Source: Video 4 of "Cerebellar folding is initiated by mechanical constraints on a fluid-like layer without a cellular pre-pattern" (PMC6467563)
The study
The authors use the embryonic mouse cerebellum to test models of brain folding, measuring growth, stiffness, tension and cell behaviour around the time folding begins. The external granule cell layer (EGL) is a layer of proliferating granule cell precursors that covers the surface of the cerebellum, over an underlying core.

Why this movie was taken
To follow individual cells in the EGL over hours in living tissue. It shows a 250 µm cultured slice of embryonic day 16.5 cerebellum, Atoh1-CreER/+; R26 Ai75/+, with tamoxifen given two days earlier so that a scattered fraction of EGL nuclei carry nuclear tdTomato (shown in grey). Confocal stacks were taken about every 3.5 min for 5 h. This is the same time-lapse as Video 3, with a subset of cells tracked and their positions marked by computer-drawn coloured spheres; the colours are not fluorescent markers. Single panel, no printed clock. The scale bar has no printed value; it is 20 µm in the matching figure.

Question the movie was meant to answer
How do the positions of individual EGL cells, and their positions relative to neighbours, behave over several hours?

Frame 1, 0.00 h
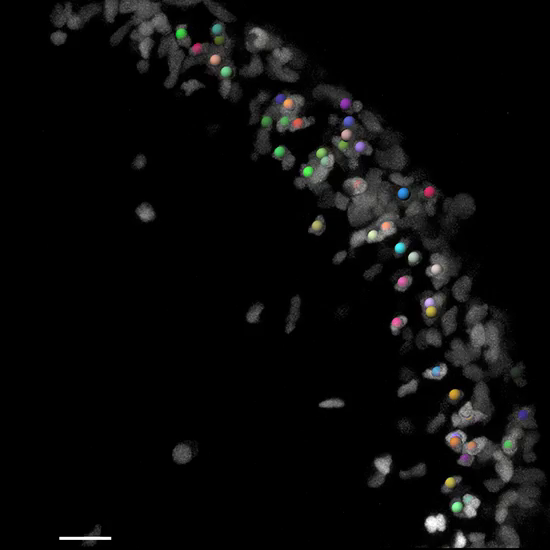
The external granule cell layer (EGL) is the cerebellum's outer germinal sheet. Its granule cell precursors arise from the Atoh1-expressing rhombic lip, spread beneath the pia and divide. Most of their expansion, driven by Sonic hedgehog from Purkinje cells, starts only shortly before birth (PMC7843939), so at E16.5 the layer is still in its early growth. Because it expands over a core growing at a different rate, its mechanics matter for folding: cells that hold their neighbours would make it behave like an elastic sheet, whereas cells that exchange neighbours would let it flow and relax stress. Following individual nuclei for 5 h can distinguish these behaviours.

At the start, the labelled nuclei form a curved band several cells deep, with the pial side facing the empty outside and the core on the concave side. Recombination two days earlier marked only some precursors, so dark gaps within the band probably hold unlabelled cells. The nuclei range from round to elongated and point in varied directions, as expected of a loosely ordered, possibly motile population, though shape alone does not prove movement. The few nuclei scattered in the core, some spindle-shaped, are probably Atoh1-lineage cells that have left the layer or never joined it. The spheres mark neighbouring clusters along the band, giving a starting map against which mixing can be judged.

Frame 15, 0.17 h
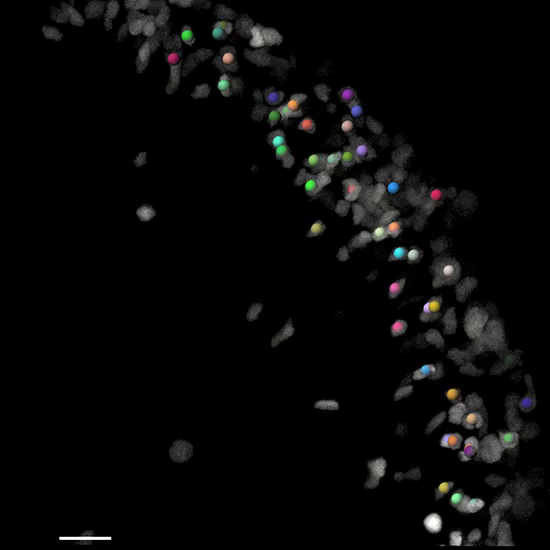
The granule cell precursors are already moving individually, so over ten minutes the EGL is behaving less like a sheet of fixed neighbours. Near the upper end of the tracked band, one nucleus travels about 10 µm toward the core-facing side while two former neighbours shift about 5 µm in other directions, opening gaps between them. Farther along, two tracked outer cells move apart, whereas one deeper cell leaves a close neighbour and approaches another group.

Slice drift or uniform stretching would not produce this mixture of directions, and several core nuclei hardly move, although one spindle-shaped core nucleus shifts about 8 µm. Active migration, with the nucleus pulled forward inside an elongated cell, is the probable cause; nuclear label alone cannot separate this from nuclear movement within a stationary cell. The band keeps its overall shape, so local rearrangement need not deform the layer. Whether cells continue apart or return will distinguish lasting exchange from jostling.

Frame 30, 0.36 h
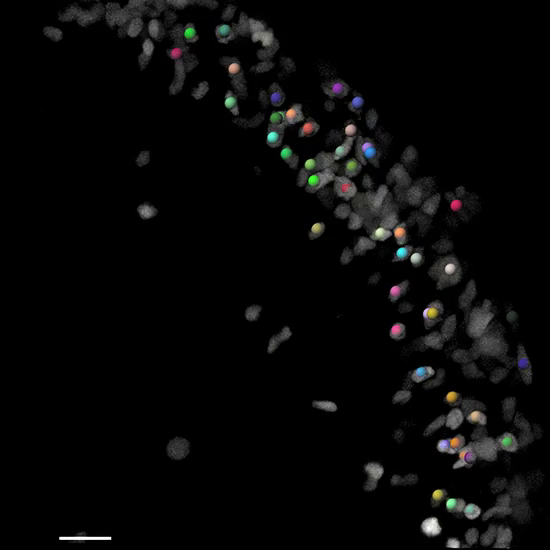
The granule cell precursors keep exchanging neighbours, with the fastest travelling a cell length or more along the EGL in about 11 minutes. On the pial side toward the lower end of the band, two tracked nuclei move roughly 15 µm along the surface in the same direction. One is stretched along its path, as expected when a nucleus is pulled through an elongated migrating cell. Higher in the band, another outer nucleus moves about 9 µm along the surface the opposite way, staying just as close to the pia. Deeper cells near the upper end move 5 to 7 µm toward the core or along the layer, so cells pass one another instead of being carried by a shared flow.

A mid-band nucleus covers about 16 µm and ends beside a new neighbour; most of this comes in the last few minutes, suggesting saltatory movement, though a tracking swap is possible for so large a jump. Motility is uneven: one pair on the core-facing side stays together, a lone inner nucleus hardly moves, and another close pair doubles its separation to about 8 µm. The layer's outline persists.

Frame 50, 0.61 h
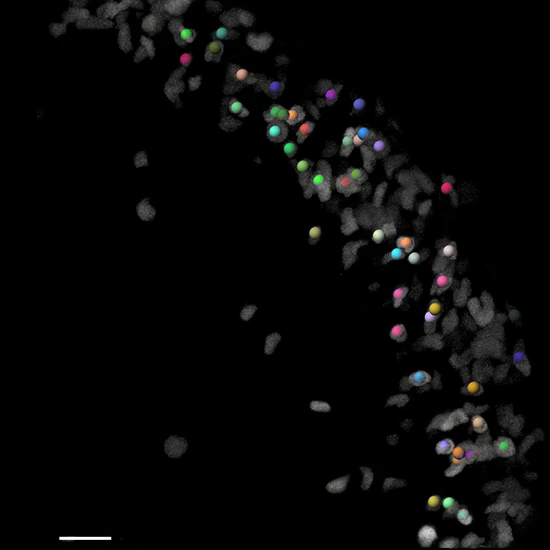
The granule cell precursors are both rearranging and dividing. On the pial side of mid-band, one tracked nucleus sits in a large, round, diffuse patch of label, as expected when the nuclear envelope breaks down at mitosis and nuclear tdTomato spreads through the rounded cell; precursors filmed in chick slices likewise round up before dividing (PMC6811643). About four minutes later two tracked nuclei lie about 9 µm apart there, and their label soon condenses into two compact, bright bodies. They are about 12 µm apart by the end, which fits daughters separating along the layer and makes division very likely. In the upper band, by contrast, two nuclei that started about 7 µm apart and then overlapped begin to come apart, so that pair looks like passing neighbours. The EGL can thus add cells while neighbours slide past one another.

Migration remains intermittent: lower in the band, one nucleus moves about 9 µm toward the pia in the first seven minutes, then nearly stops. Two nuclei overlapping in projection end about 8 µm apart, one joining another pair, although a deeper group above them stays largely together. Beneath the lower EGL, a bilobed object resolves into two nuclei, one about 12 µm farther into the core; these could be separating neighbours or sisters.

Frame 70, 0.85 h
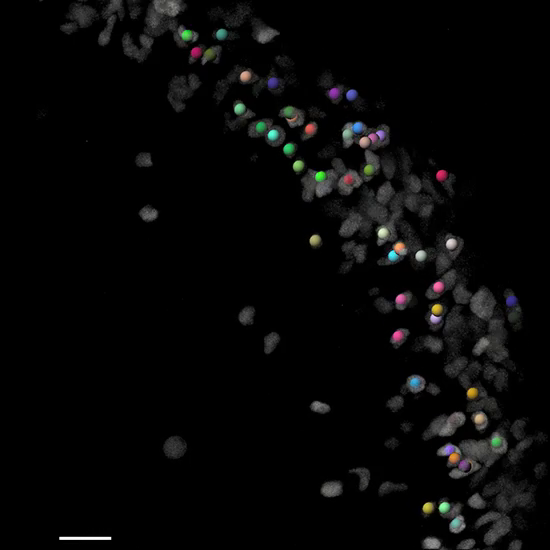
The precursors keep sorting independently, and one shows how fast neighbours can be replaced. A pial-side nucleus in the lower band runs about 21 µm along the surface in 14 minutes, passing a tracked neighbour that hardly moves. Nearly half the distance comes in the last few minutes, which fits saltatory migration, the nucleus being pulled forward in bursts.

In the upper band, the two overlapping nuclei separate steadily to about 12 µm, one heading deeper and the other toward the pia. They were distinct cells about 7 µm apart at the start, so this is a meeting and parting of neighbours, not a division. The probable daughters seen at 0.61 h widen their gap from about 12 to 17 µm. A new track also appears in the outer cluster, but no mitotic figure is clear there.

Contacts form as well as break: two nuclei at the upper end close from about 12 to 5 µm, while a deeper mid-band pair stays together. Most core nuclei shift little, arguing against slice drift, and the layer keeps its outline.

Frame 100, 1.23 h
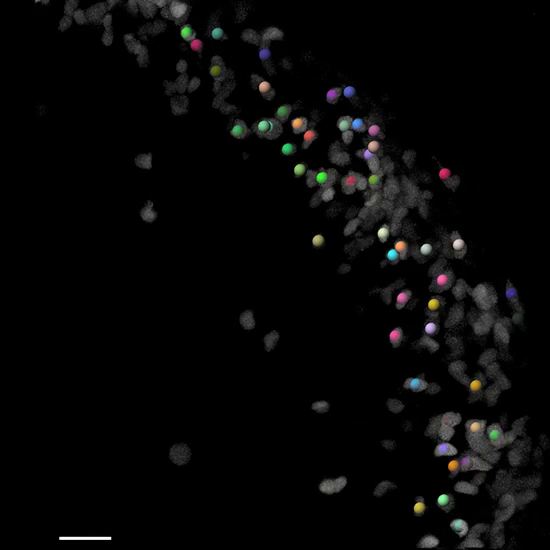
The granule cell precursors now swap order, and some new contacts prove brief. At the upper end, the two nuclei that had closed to about 5 µm part again to about 12 µm, one going deeper, so that approach looks like a passing encounter rather than adhesion. Nearby, two nuclei cross within a few µm, then separate to about 12 µm. On the core-facing side, one precursor barely moves for about 15 minutes, then jumps roughly 7 µm within one interval, passing a neighbour that had already moved the opposite way and stopped; such pauses and jumps fit saltatory nuclear migration.

Radial order changes too: in the outer cluster, the most pial nucleus drops about 9 µm and ends deepest, while two companions remain adjacent. Several deeper cells hold position. Motility is therefore uneven, and probably each cell's own rather than a tissue flow. In the core, a sharply curved nucleus disappears as a separate object while its neighbour becomes bilobed, probably because the two come together.

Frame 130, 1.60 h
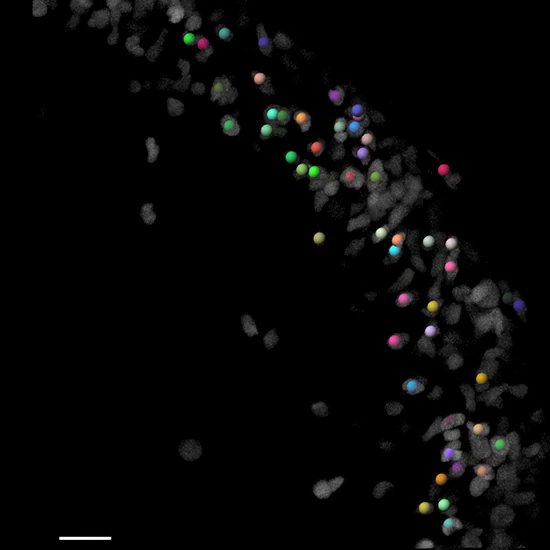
The precursors remain motile, and cells that met earlier now part. In the upper band, one large patch of label holding almost coincident tracks resolves into two nuclei about 6 µm apart within roughly 7 minutes. They are two precursors that had only just met, one having jumped onto the other, so no division is involved. The larger one stays round and undivided as it settles beside another precursor, which warns that a round shape alone does not show mitosis; its partner stays put. Lower down, two nuclei tracked since the start emerge from overlap and separate to about 9 µm, one moving coreward and the other toward the pia. The probable daughters of 0.61 h instead draw closer again, from about 15 to 9 µm.

Elsewhere cells approach from opposite directions: two outer precursors about 17 µm apart each travel some 8 µm and end overlapping in projection, one leaving its earlier companion. At the lower pial edge, two nuclei pass and reverse their order. This opposing traffic argues against drift or collective flow. Another outer pair closes to about 6 µm, then reopens, again suggesting transient contact. A lone deep nucleus scarcely moves, and the layer keeps its outline.

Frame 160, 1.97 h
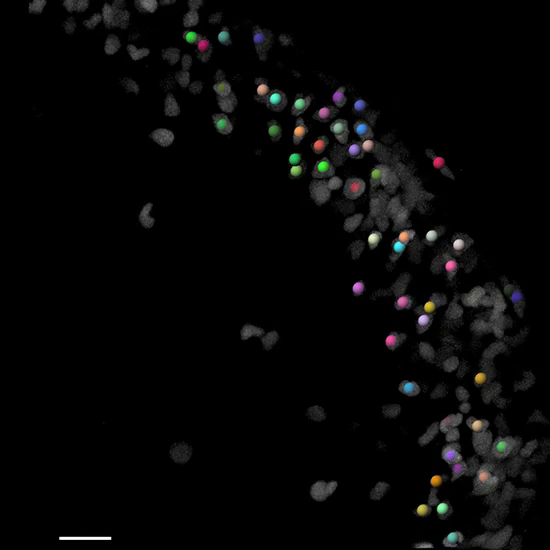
The granule cell precursors continue to trade radial positions, with one crossing the upper cluster from its core-facing to its pial side. It travels about 16 µm in roughly 22 minutes, passing close to two cells that each shift some 5 to 7 µm deeper. Such opposed paths suggest adhesions that release and re-form rather than fixed junctions, though the label cannot show contacts.

The outer pair that overlapped at 1.60 h parts to about 14 µm: one slides along the layer while the other barely moves, so they probably only passed. On the core-facing side, one precursor leaves its close neighbour and moves beside another.

At the upper end, a broad patch resolves into two compact nuclei about 6 µm apart. The patch already held a brighter and a dimmer lobe, and these turn from side by side to one above the other without any rounded stage. Sisters should share their label more equally, so overlapping neighbours fit better than division. Core nuclei mostly hold position while some change shape, and the layer's outline persists.

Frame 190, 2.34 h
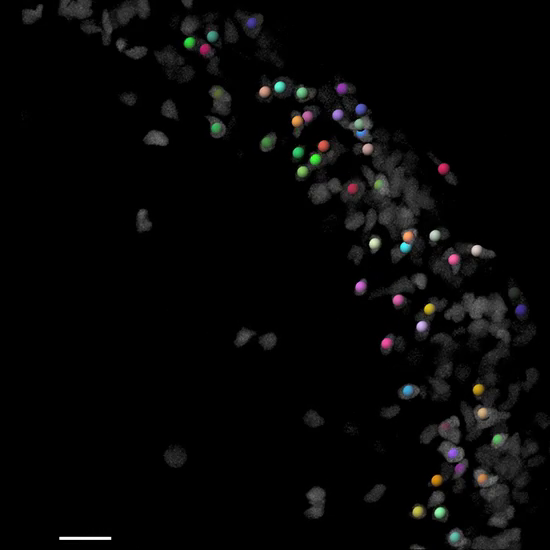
The granule cell precursors continue to change neighbours in bursts. In the upper cluster, one nucleus rests for about 11 minutes, jumps roughly 7 µm within one interval, then slows, ending about 15 µm away, mostly farther along the layer and only slightly closer to the pia. It crosses a neighbour that then shifts about 8 µm, which again fits saltatory nuclear migration, although the overlap leaves a tracking swap possible. Another nucleus leaves the outer cells and closes on a deeper precursor, from about 12 to 5 µm. Lower down, two outer cells approach from opposite directions, halving their 18 µm gap, while a close pial pair opens to about 7 µm.

Not every pair parts: one mid-band pair overlaps in projection, then reopens to its earlier spacing. Nearby, a round core-facing nucleus swells and becomes fainter and more diffuse without moving. Nuclear envelope breakdown at mitosis is the likely cause, since precursors round up before dividing (PMC6811643), though no daughters appear. Core nuclei share a shift of about 2 µm, suggesting slight slice drift, too small to explain these opposed paths.

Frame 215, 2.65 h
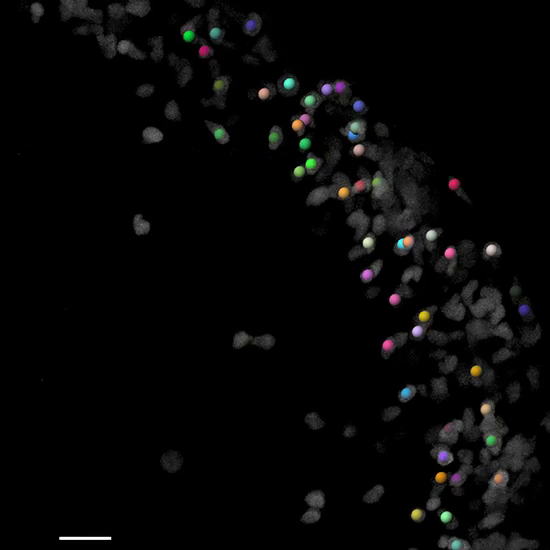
A granule cell precursor on the core-facing side of mid-band has very probably divided, which strengthens the possible mitosis noted at 2.34 h. A second tracked nucleus appears beside the faint, diffuse one within about six minutes, about 3 µm away, and the spread label then gathers into two brighter, compact nuclei, as expected when the nuclear envelope re-forms around each daughter. The two reach 5 µm, pause, then part to about 7 µm; no chromosome figure is resolved.

Migration around them stays individual and intermittent. In the upper cluster, one precursor creeps at first, then accelerates toward the pia, covering about 11 µm in all and stopping about 5 µm from an almost stationary outer cell. The outermost spindle-shaped nucleus barely moves for about ten minutes, then advances to some 7 µm along the surface with its tapered end leading, consistent with nuclear pulling into a leading process. Farther down, one nucleus moves 6 µm toward the pia while a neighbour shifts slightly coreward.

The overlapping mid-band pair stays together but reorients, so some contacts outlast others.

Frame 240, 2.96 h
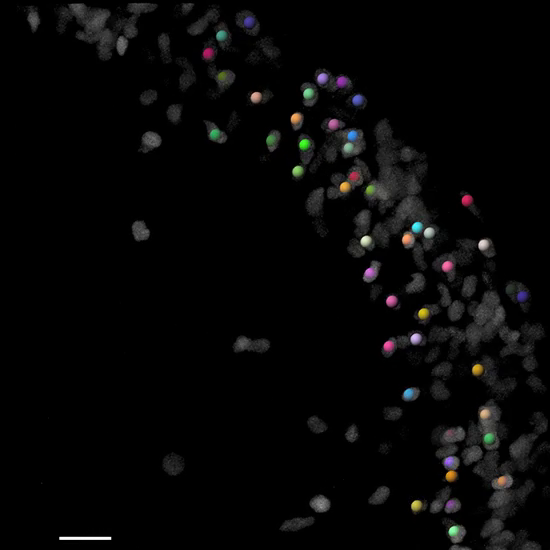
The granule cell precursors go on exchanging neighbours, and the mid-band overlapping pair noted at 2.65 h proves temporary. After about ten more minutes together, one cell leaves its nearly stationary partner, moves about 8 µm toward the pia and ends roughly 5 µm from another precursor. In the upper cluster, a deeper cell advances steadily for about 11 µm, mainly along the layer, opening its gap with a former neighbour from 3 to 15 µm. A lower-band cell instead pauses, then covers most of its 10 µm path within a few minutes, so both smooth and saltatory migration occur.

The probable daughters seen at 2.65 h reorient but stay about 5 to 7 µm apart, so these sisters are not yet dispersing. Several other tracks end, more likely from nuclei leaving the tracked depth or overlapping than from cell death.

Below the EGL, one core nucleus elongates into a spindle and slides away from its partner, probably migrating, while most core nuclei hold position.

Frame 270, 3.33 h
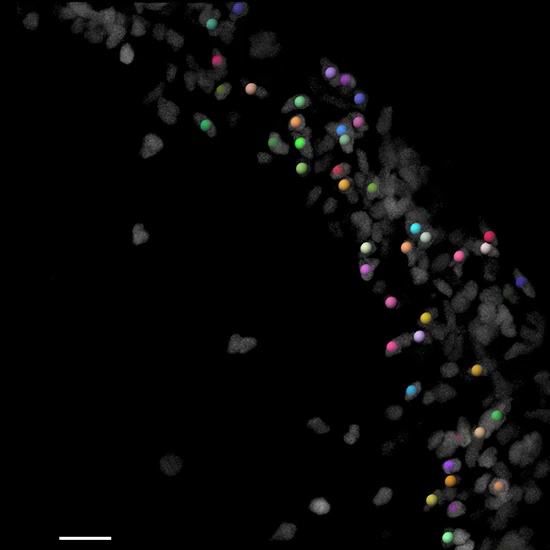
The granule cell precursors keep migrating past one another, and one pial-side cell shows the clearest nuclear translocation so far. Its label first tapers ahead of the nucleus along the surface. The nucleus hardly moves for about seven minutes, then advances steadily to cover about 16 µm. The taper ends up trailing behind it, as expected if the nucleus is pulled into a leading process. It stops about 5 µm from an almost stationary neighbour that had been 18 µm away.

In the lower band, two precursors reverse order by moving in opposite directions over some 7 and 9 µm. Their tracks nearly overlap but stay smooth, favouring a real passing over a tracking swap. In the upper cluster, one cell moves about 9 µm pialward, mostly late, while another shifts some 5 µm coreward, yet that second cell keeps its close partner. Neighbour exchange is therefore frequent but uneven.

A spindle-shaped core nucleus moves about 6 µm; most others hold position, so drift cannot explain this traffic.

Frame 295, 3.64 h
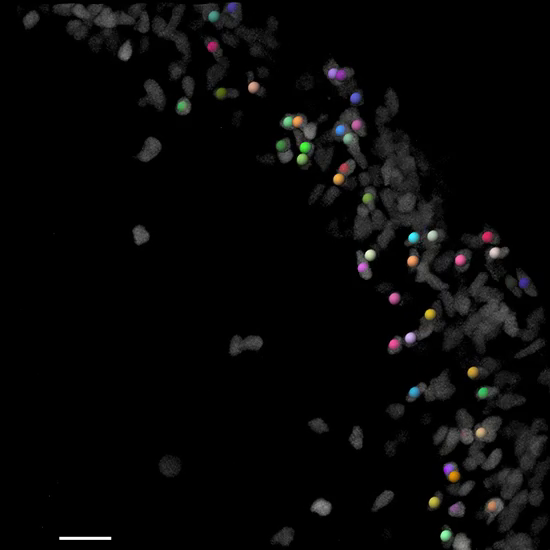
The granule cell precursors keep forming and breaking contacts by individual, burst-like movement. In the upper cluster, one precursor holds still for about ten minutes, then moves roughly 9 µm coreward and stops about 3.5 µm from a neighbour that has hardly moved. On the core-facing side nearer the upper end, another waits just as long, jumps about 6 µm within one interval, then continues more slowly along the layer, for 11 to 12 µm in all. Both fit saltatory nuclear migration, and their different headings suggest that each cell times and steers itself.

Lower in the band, one precursor leaves a stationary companion, widening their gap from about 9 to 15 µm, while a cell farther along moves about 8 µm the opposite way, mostly early. Two core-facing neighbours close from about 11 to 7 µm.

In the core, a bilobed object stretches into a dumbbell, probably two touching nuclei easing apart. Other core nuclei mostly stay put, so slice drift cannot explain the traffic.

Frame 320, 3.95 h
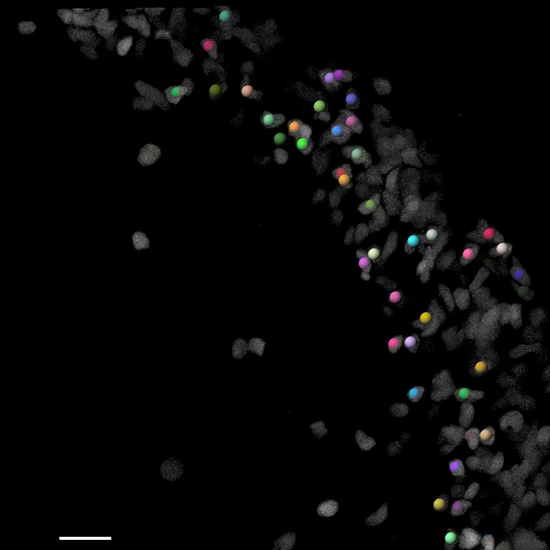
The granule cell precursors keep migrating in bursts, and one makes among the fastest moves so far, crossing the upper cluster from its core-facing side toward the pia. It moves about 6 µm in the first interval, overlapping an almost stationary neighbour, covers roughly 10 µm in the next and another 6 µm in the third, then stops between two groups: about 22 µm in 11 minutes. A faint nucleus stretched along this path fits nuclear translocation, although the overlap leaves a tracking swap possible.

Beside it, two precursors stay together for about ten minutes before one leaves, widening their gap from 3.5 to 10 µm. Another moves about 7 µm along its own tapered label, leaving two companions that stay close, consistent with a nucleus entering a leading process. In the lower band, a cell shifts about 7 µm coreward, mostly late, while its neighbour moves slightly pialward.

In the core, the dumbbell resolves into two rounded nuclei. They match the two separate nuclei that came together there before 2.65 h, so this is touching neighbours parting, not division.

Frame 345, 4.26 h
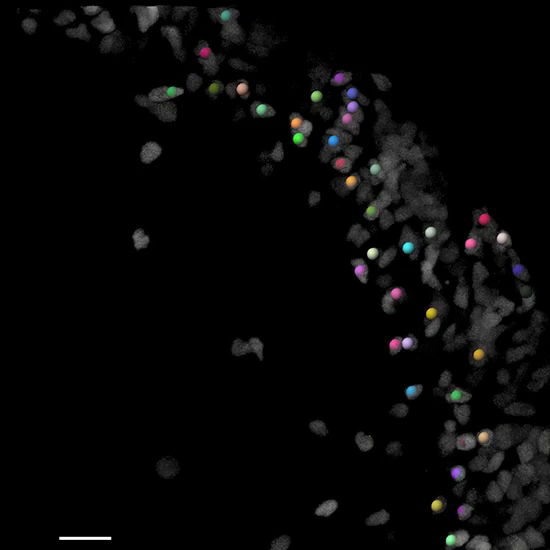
The granule cell precursors keep swapping neighbours in bursts, and one moves through the outer upper cluster. It stays beside its companion for about six minutes, jumps roughly 8 µm in one interval, overlaps another cell, and ends about 5 µm from a third, having moved along the layer and deeper below the pia. The companion scarcely moves, so their gap opens from 3 to 12 µm. A deeper precursor first closes on a neighbour from about 10 to 5 µm, then jumps back some 7 µm, suggesting that heading can reverse, unless the track switched nuclei. The probable sisters of 2.65 h, still only 4 µm apart as the interval begins, now part gradually to about 8 µm.

Three adjacent pial cells lower down all shift 4 to 6 µm the same way and stay together, but at different times, which favours individual movement over a shared push. Nearby outer cells move little.

In the core, the two nuclei separated at 3.95 h join again into a bilobed object, again as touching neighbours.

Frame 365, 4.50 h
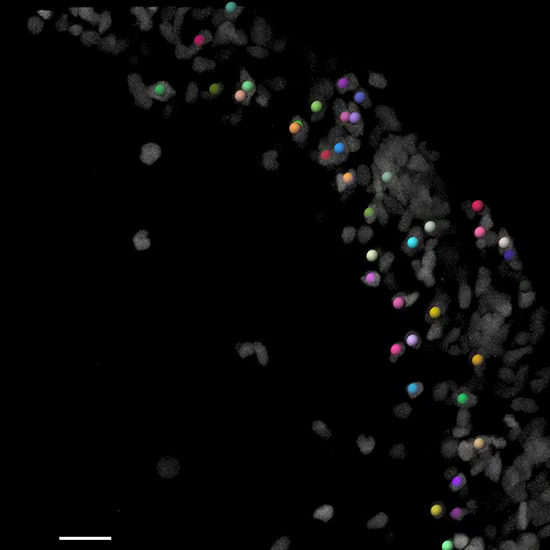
The granule cell precursors still move in pauses and jumps, each on its own schedule. In the upper band, one waits about five minutes, then jumps roughly 12 µm in one interval, partly along the layer and partly toward the pia, and settles about 5 µm from a nearly stationary cell that had been 11 µm away. On the outer surface, a tapered nucleus stays put for some twelve minutes, then covers about 6 µm in the last interval and closes on its own still neighbour from 14 to 5 µm. Such timing argues against a shared push.

On the core-facing side, two close cells come to overlap and reverse order. Nearby, another moves about 7 µm, mostly in one interval, and closes on a neighbour from 9 to 6 µm. It leaves its probable sister, their gap widening from about 8 to 12 µm. The close pair beside them reorients but stays together.

Along mid-band's inner edge, an untracked lobed nucleus resolves into two rounded ones about 6 µm apart, either touching cells separating or late division. The core's bilobed object remains joined, still suggesting touching neighbours.

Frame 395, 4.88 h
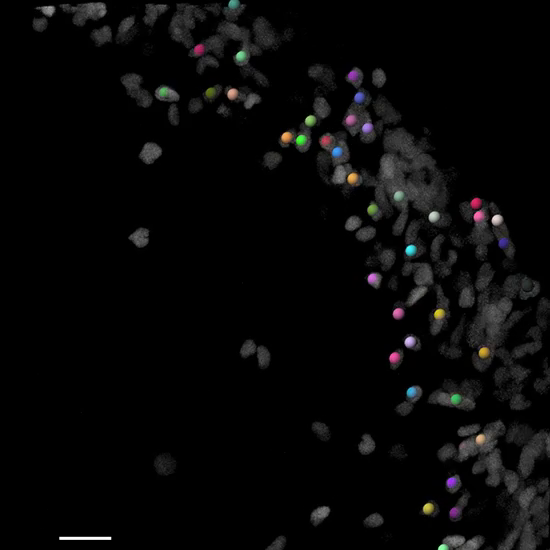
The granule cell precursors are still exchanging neighbours as the 5 h record nears its end, so the EGL stays fluid-like at cell scale. At the upper end, one cell waits beside its partner for about eight minutes, then travels some 12 µm, obliquely toward the pia, and stops, opening their gap from 5 to 16 µm. Again this fits saltatory nuclear migration.

Along the outer surface, one nucleus advances about 9 µm in steps, leaving its neighbour behind, while another closes on a nearly stationary cell from 10 to 5 µm. A precursor in the dense patch instead moves about 9 µm the opposite way, over half of it late, which argues against shared flow.

The core-facing pair that overlapped at 4.50 h separates to about 6 µm. Another pair reorients when one cell jumps about 5 µm, yet stays together, so exchange remains uneven. The core's bilobed object resolves again into two nuclei, supporting touching neighbours, and the layer keeps its outline.

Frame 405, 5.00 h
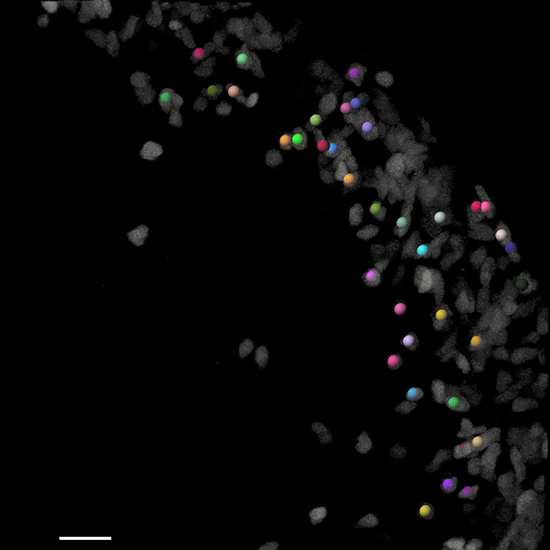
The granule cell precursors end the record as they began, moving independently and changing neighbours. In the lower band, one accelerates over about 10 µm, along the band and partly toward the pia, nearing a neighbour (12 to 8 µm) but leaving another behind (10 to 18 µm). In the upper band, another shifts about 10 µm into the elongated label ahead of it, mostly late, again suggesting nuclear translocation. In the upper cluster, two cells converge from about 10 to 4 µm, mostly in the last interval, as one leaves a stationary companion. An outer pial cell instead moves mostly early, and the pair above it reorients but stays together.

Below the EGL, a faint, round core nucleus disappears, possibly by leaving the imaged depth; mitosis or death cannot be excluded. Other core nuclei hardly move. Over 5 h, persistent exchange within a stable outline supports a fluid-like EGL, in which rearrangement could relax stress, although this movie does not measure force.

